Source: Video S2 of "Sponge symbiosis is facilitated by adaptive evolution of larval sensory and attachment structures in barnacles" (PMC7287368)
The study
The authors collected barnacles living in marine sponges, reared their larvae from the first naupliar instar to the cyprid (the barnacle larval stage that seeks a settlement site), offered cyprids host sponge, and compared larval attachment structures, host surfaces and phylogeny. Cyprids carry a pair of extendable antennules with sensory and attachment devices.

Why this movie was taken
It illustrates live larvae and their behaviour before permanent settlement. It appears to be an edited sequence of single-view light microscopy clips, with no fluorescent markers; colours are natural or due to lighting. The opening clip, on a dark background, is labelled "Naupliar larvae released from the adult"; the movie ends on a reddish-brown surface, presumably host sponge. Animals are untreated as far as stated. The species is not named for this movie (settlement was studied in Euacasta dofleini and Membranobalanus brachialis). No clock or scale bar is visible in the two frames checked; playback speed is unknown, and many frames are repeats.

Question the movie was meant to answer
What do the larvae look like, and how do they behave and use their antennules in relation to the host surface?

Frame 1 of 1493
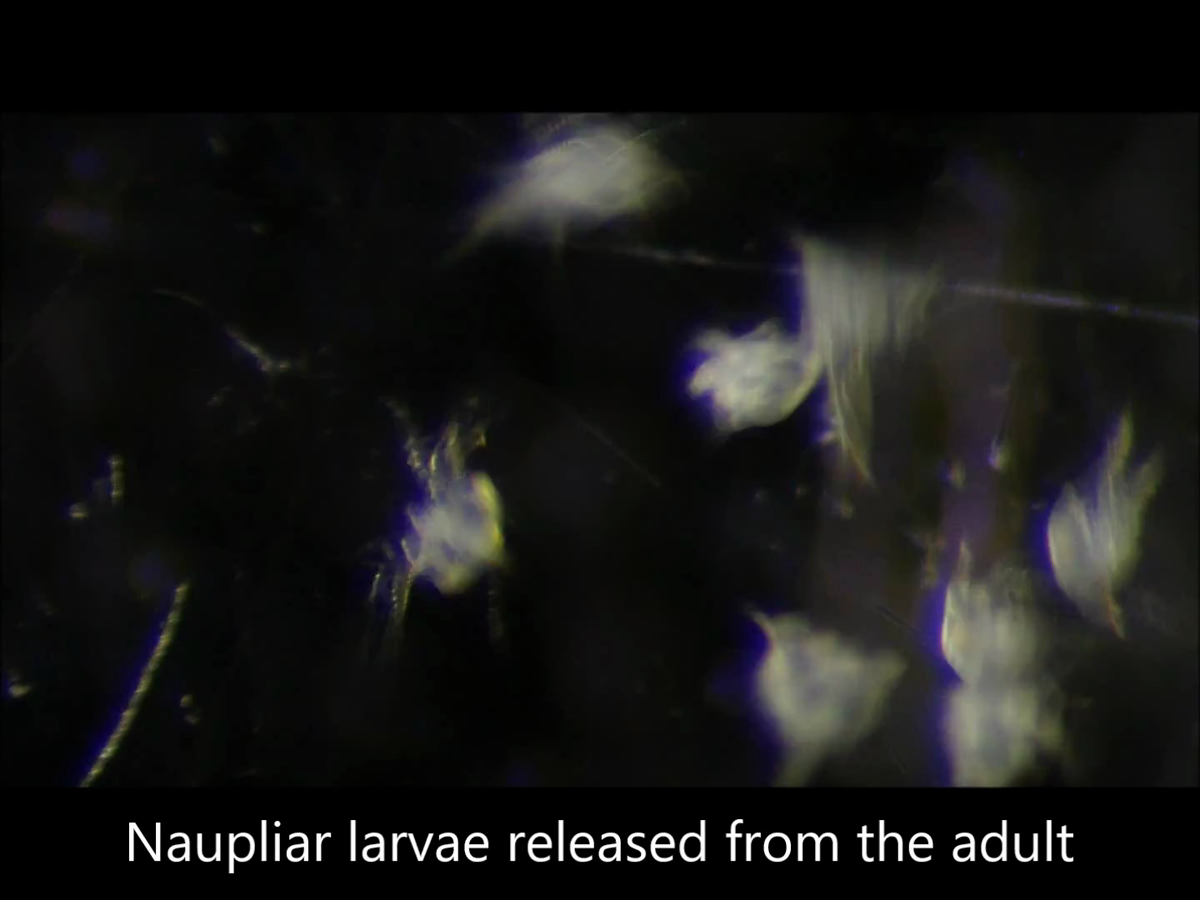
The barnacle brood has just entered its dispersal phase: the caption identifies these animals as nauplii released from the adult, and at least half a dozen are loose in the water, separate from any host tissue. Barnacles generally brood embryos in the mantle cavity and hatch them as nauplii that swim with three pairs of setose limbs: antennules, antennae and mandibles. One larva here holds its limbs splayed from a compact body, and another, roughly shield-shaped, has pointed front corners that are probably the frontolateral horns typical of barnacle nauplii. Several others are smeared into streaks and fans, which suggests fast limb strokes or swimming during the exposure, although defocus contributes and a single frame cannot show direction or beat rate. The bodies look pale because their cuticle and contents scatter light, so internal organs cannot be resolved.

After a series of naupliar moults, the larva becomes a cyprid, which does not feed and must find a place to settle. Its antennules then serve as walking legs, chemical and touch sensors, and adhesive organs. The study asks how those antennules meet a living sponge, a soft host surface quite unlike rock. No cyprid or host contact is visible yet; this is the starting point.

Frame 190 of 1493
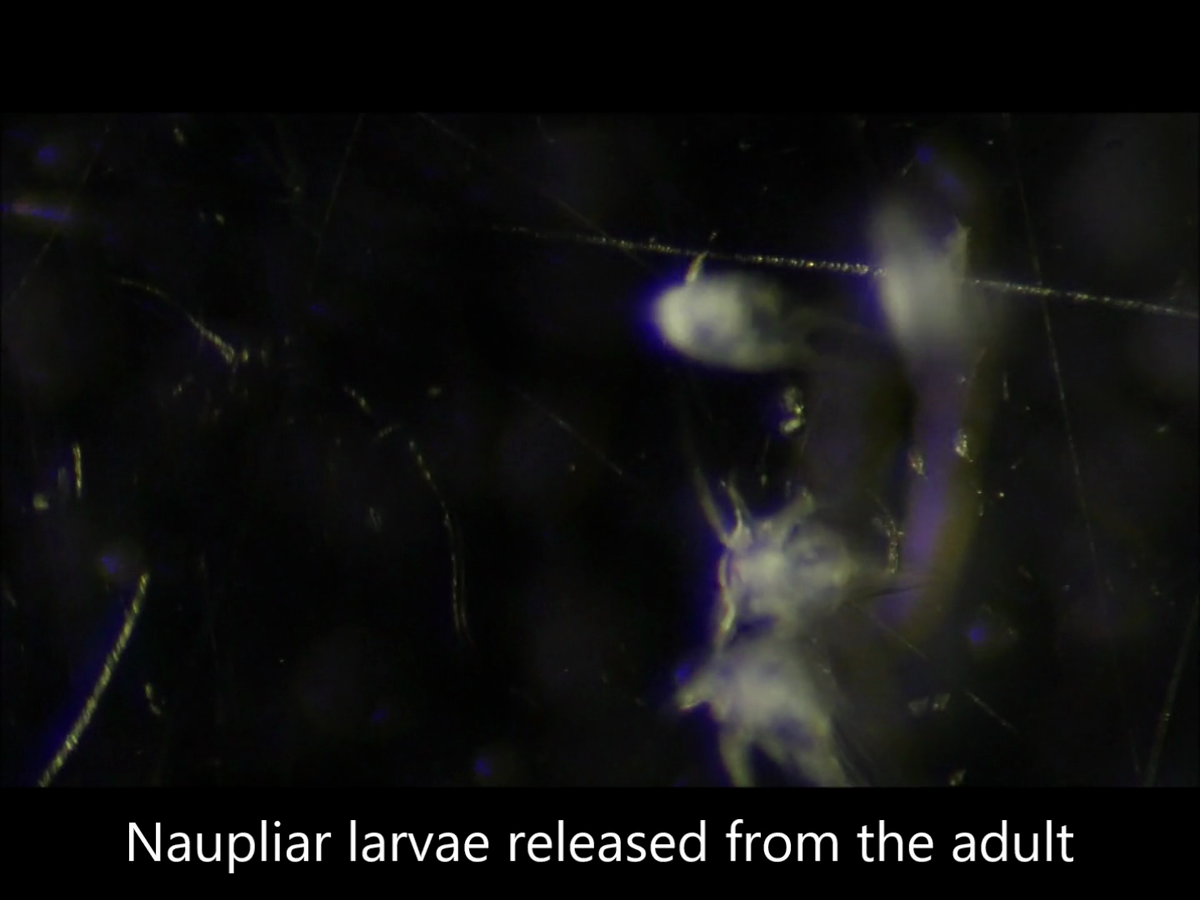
The newly released nauplii are swimming actively, but unevenly: some cross the field between views while others linger. Because the larvae change position independently of the fixed fibres and of each other, they are propelling themselves rather than just drifting in a current. One larva stays in nearly the same spot through most of the interval while its splayed limbs change posture, and a second comes to lie beside it. Another lingers above them, then leaves that spot. At this size water is so viscous that a nauplius coasts very little between limb strokes, so the lingering larvae may be beating weakly, or may be touching the dish or caught on debris; the view cannot separate these.

Briefly sharp views of slower larvae show a shield-like body with pointed projections, which strengthens the earlier reading of frontolateral horns. Fewer larvae are in view at the end, and most of those left are on one side. Light attraction could produce that grouping, but so could chance. No cyprid or host contact has appeared.

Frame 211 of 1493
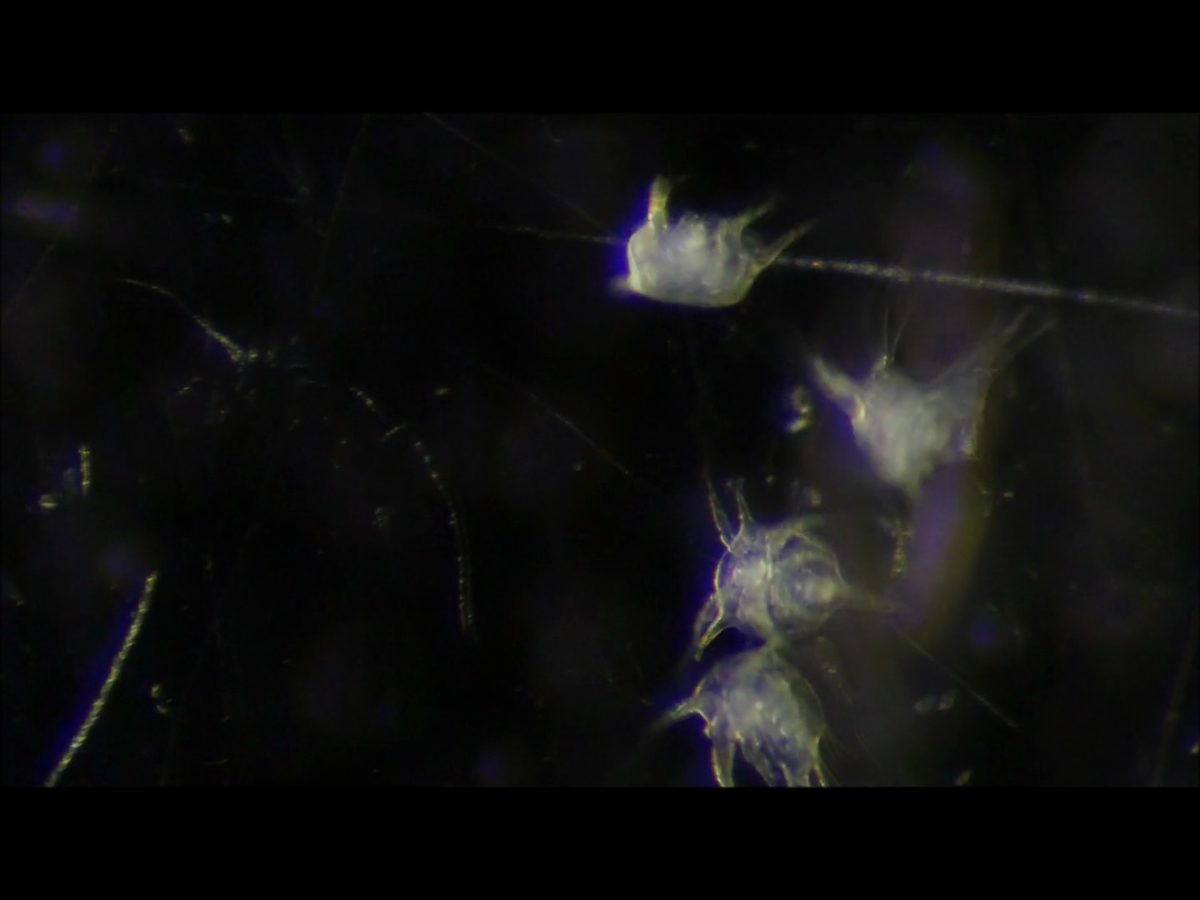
The nauplii are using their limbs to reposition and turn, rather than travelling far. The uppermost larva tips over, swings back and shifts up beside the fibre, then changes limb posture several times while its body moves little. Its neighbour moves in toward the stationary pair, then eases away again. The pair keeps its place, but one larva spreads a limb outward, so it is alive even without making headway.

Limb strokes with little net travel fit swimming in viscous water, where progress depends on the power stroke gaining more than the recovery stroke loses. In other nauplii, setae fan out to raise drag on the power stroke and fold on the return. The fine bristles now visible on the neighbour's limbs could work this way, but the stroke cycle is not resolved. Turning probably comes from unequal left and right strokes; contact with the dish or fibre could also contribute. Part of the sharper anatomy reflects a focus shift. No cyprid or sponge is present yet.

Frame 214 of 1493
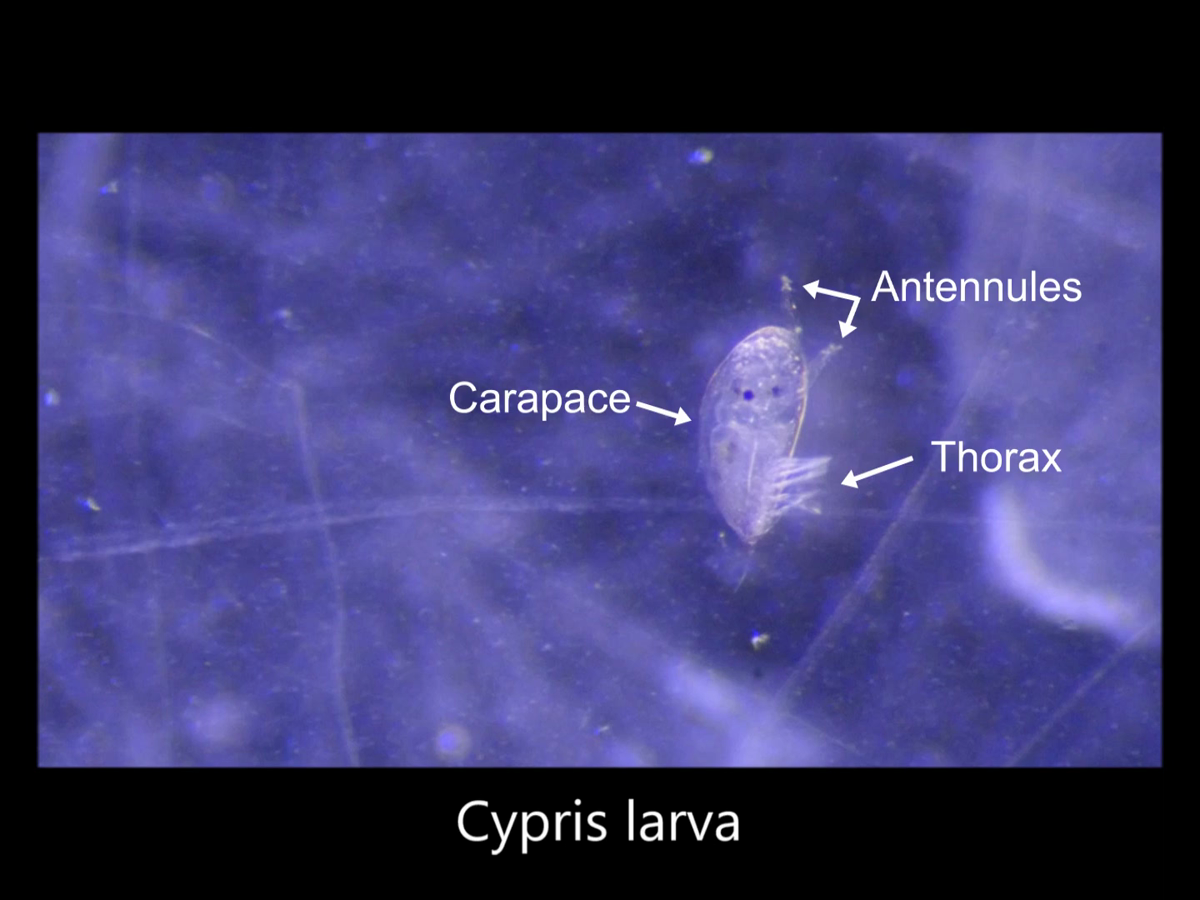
The larva is now a cyprid, the stage that searches for a settlement site. The metamorphosis itself is not shown: the movie cuts to another clip, and the two larvae need not be the same individual.

The body plan has been rebuilt for searching. A smooth carapace encloses most of the animal in place of the horned shield, and the labelled thorax puts out a comb of limbs from the ventral gape. In other cyprids, six pairs of thoracic limbs drive swimming, freeing the antennules for walking, sensing and temporary adhesion. Both antennules here extend well beyond the front of the carapace, far enough to reach a surface before the body does, though contact cannot be judged. Two dark spots behind them are probably the paired compound eyes, and the grainy contents in front may include lipid reserves, which fuel this non-feeding stage. No host sponge is identifiable, and a stepping or swimming sequence is not yet visible.

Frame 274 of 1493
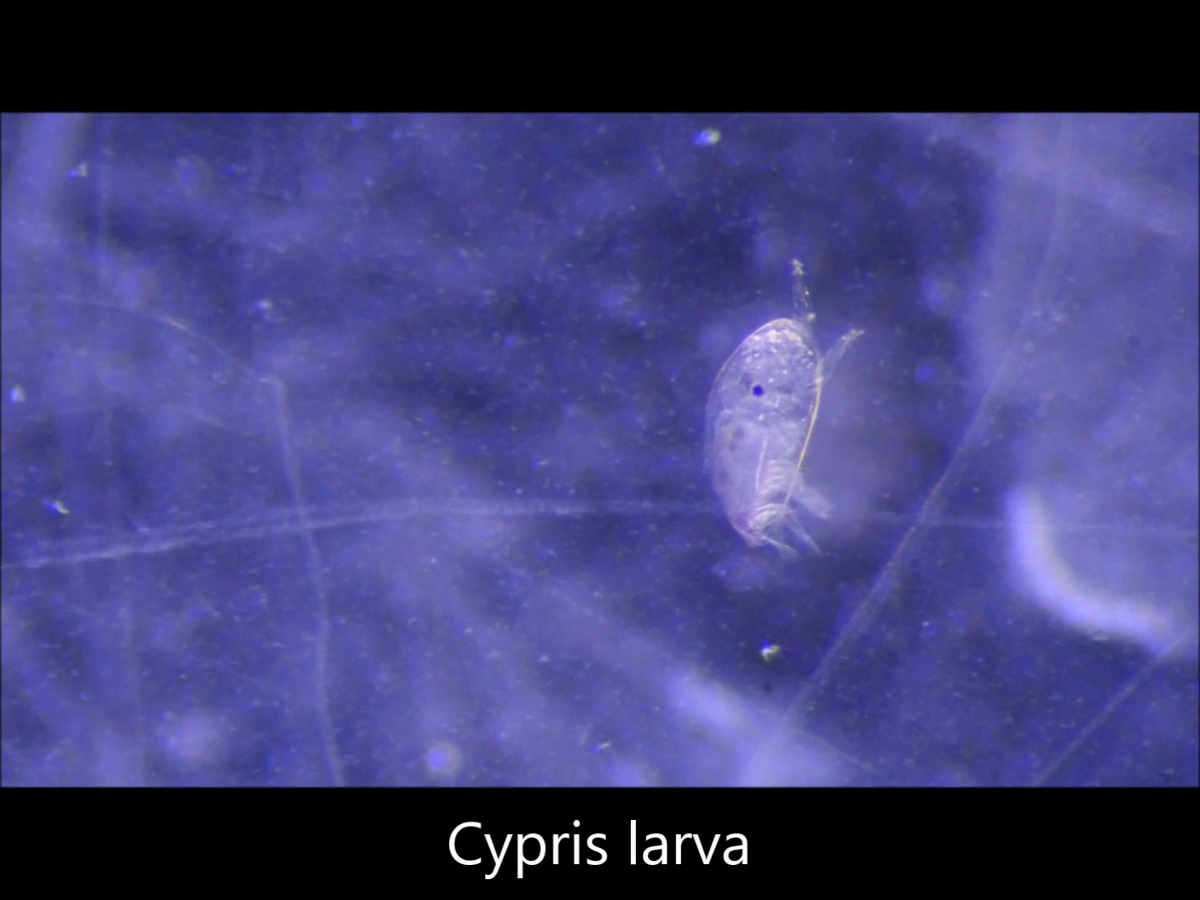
The cyprid works its thorax while its body holds station. The labelled picture was a frozen still, so almost all of this interval shows no living movement; the biology lies in comparing that still with the first moving view. The thoracic limbs have gone from a comb pointing straight out of the ventral gape to a splayed set, some swept toward the rear end. Curved bands near the gape are probably thoracic segments, so the whole trunk may have flexed along with its limbs. In other cyprids, a rearward sweep of these limbs is the swimming power stroke, but two postures separated by a freeze establish neither a beat nor its speed.

Allowing for the slight enlargement of the view, the larva lies in nearly the same place against the background fibres, and both antennules remain extended, one differing slightly at its tip. The antennules could be holding a surface while the thorax moves, but a weak or isolated stroke, or contact with the dish, would look the same. One eye spot is now faint, which suggests a slight roll or focus change. There is still no sign of walking or of host sponge.

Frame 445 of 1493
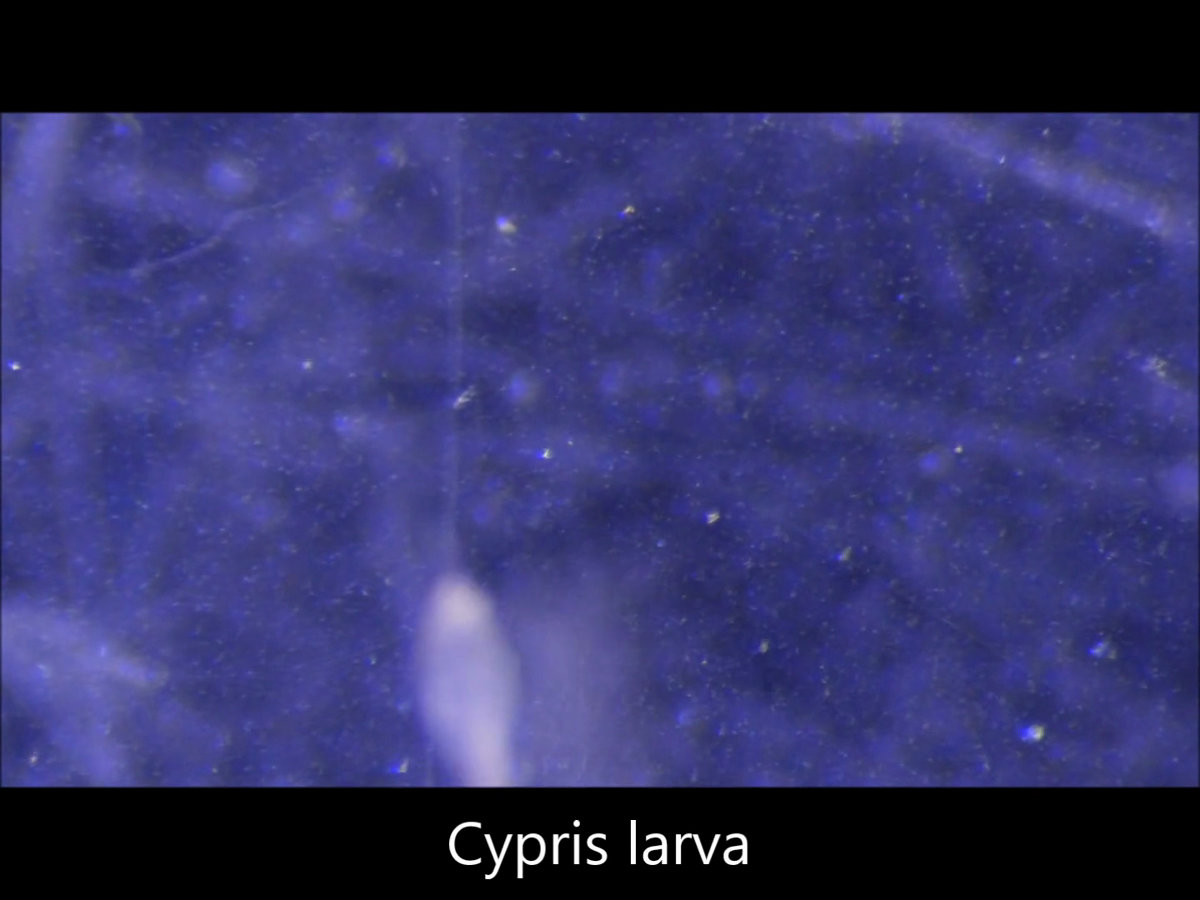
The cyprid alternates between holding station and sudden departures, a stop-and-go pattern that would suit a larva sampling sites. It first stays put while one antennule swings farther from the body. Its thoracic limbs then swing out as a comb, and it at once darts away, turns sharply and leaves the view. After the dish is shifted, apparently to follow it, it pauses again for roughly 80 frames with its antennules extended. There the thoracic limbs go from an outward comb to a rearward sweep and back. They are again in the comb when it darts out of view a second time. A comb just before each departure strengthens the reading that the following rearward sweep is the swimming stroke, although the sweep itself is too fast to resolve. Fine processes at the rear are probably the caudal rami.

During the long pause the antennule tip barely moves against fixed debris while the thorax works, as expected if the tip is gripping, but contact is not visible. Any hold was temporary, because the larva left against an unchanged background. A blurred cyprid, presumably the same one, returns within about ten frames, now out of the focal plane. In other cyprids, antennular adhesion is reversible during exploration, but simple pauses in swimming fit too. No stepping or host sponge is visible.

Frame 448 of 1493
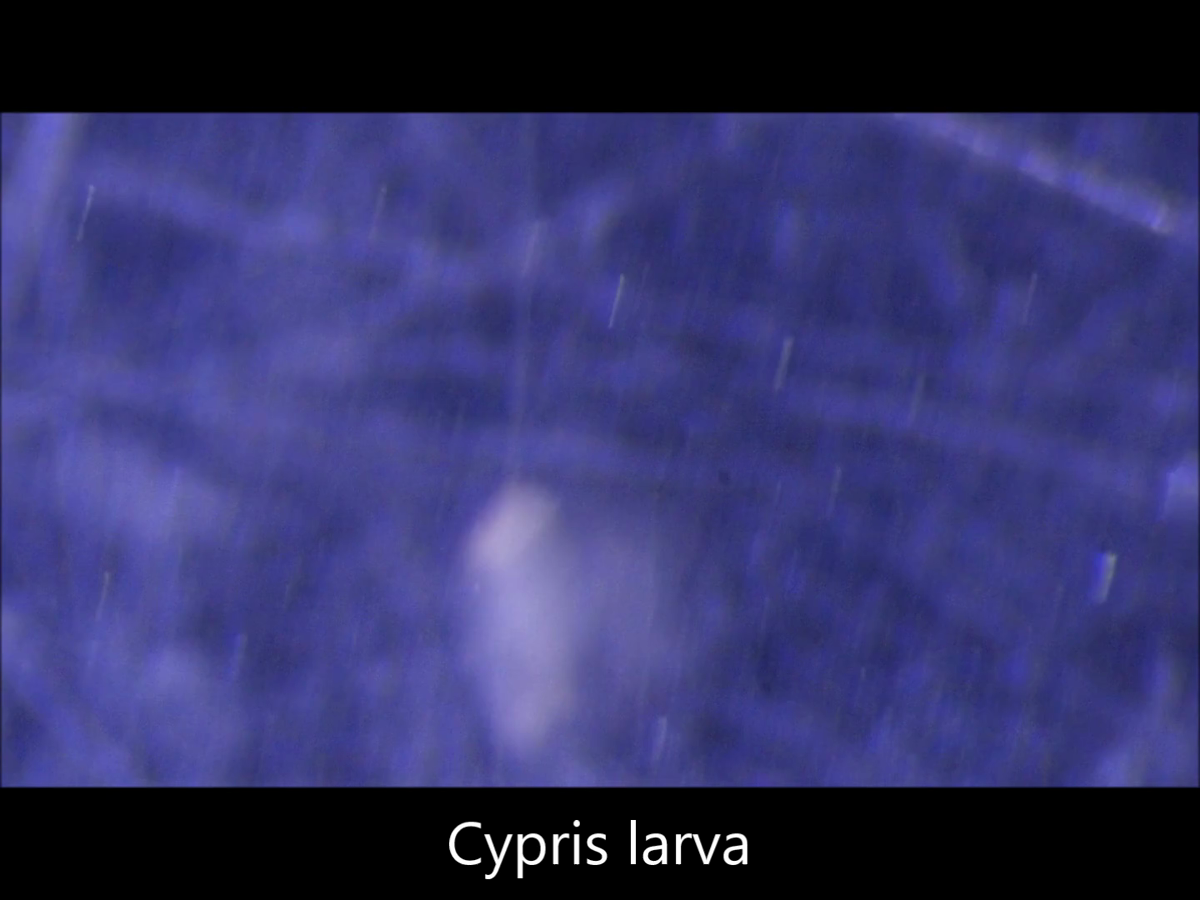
The cyprid stays free of any firm hold on the debris-strewn surface, but this interval shows little that can be credited to its own swimming. Most of its apparent movement comes from the dish being shifted, probably to bring the larva back into view: the fine debris streaks and moves together while the larger fibres barely move. The larva shifts the same way but less far, so relative to the debris it slips by roughly a quarter of its body length, mostly along its long axis.

A larva gripping that surface should have moved with it. Slow swimming could produce the slip, but so could water and a suspended larva lagging behind a moved dish, or a difference in depth. The antennules and thoracic limbs are too blurred to decide. Because the fibres do not follow the debris, they probably lie beneath the dish, making debris the better reference than the fibres used in earlier notes.

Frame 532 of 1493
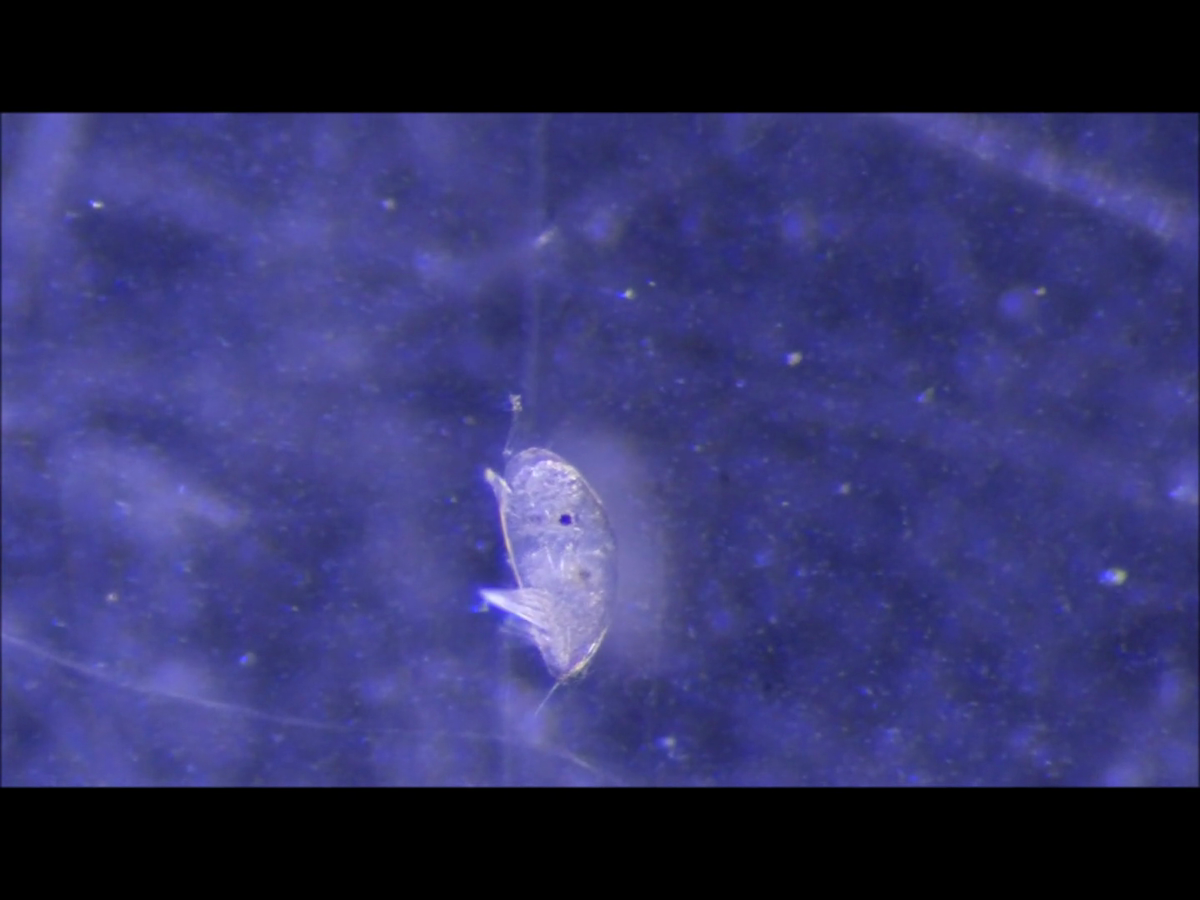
The cyprid turns as it stops, then cycles its thoracic limbs without travelling. In the first part of the interval it rolls through a view with both eyes showing and no limbs exposed, then comes to lie on its side with its ventral gape open. From there the limbs begin splayed, are drawn almost entirely inside the carapace, then re-emerge spread toward the rear and swing out as a tight comb. The carapace thus acts as a garage for the swimming limbs. Tucking them away probably cuts drag and protects them, while the comb probably sets up the next rearward power stroke.

Once it has settled, the body keeps nearly the same place against the debris. One antennule stays extended with its speckled tip almost fixed until a slight shift at the end, while the other, first hidden, appears beside the front of the carapace and angles outward. This strengthens the idea of a temporary antennular hold, but a tip snagged on the faint strand ahead, or limb movements too weak to drive the body, would look similar. The late, small ventral and rearward shift could be recoil from the limbs swinging forward. Neither stepping nor host sponge is visible.

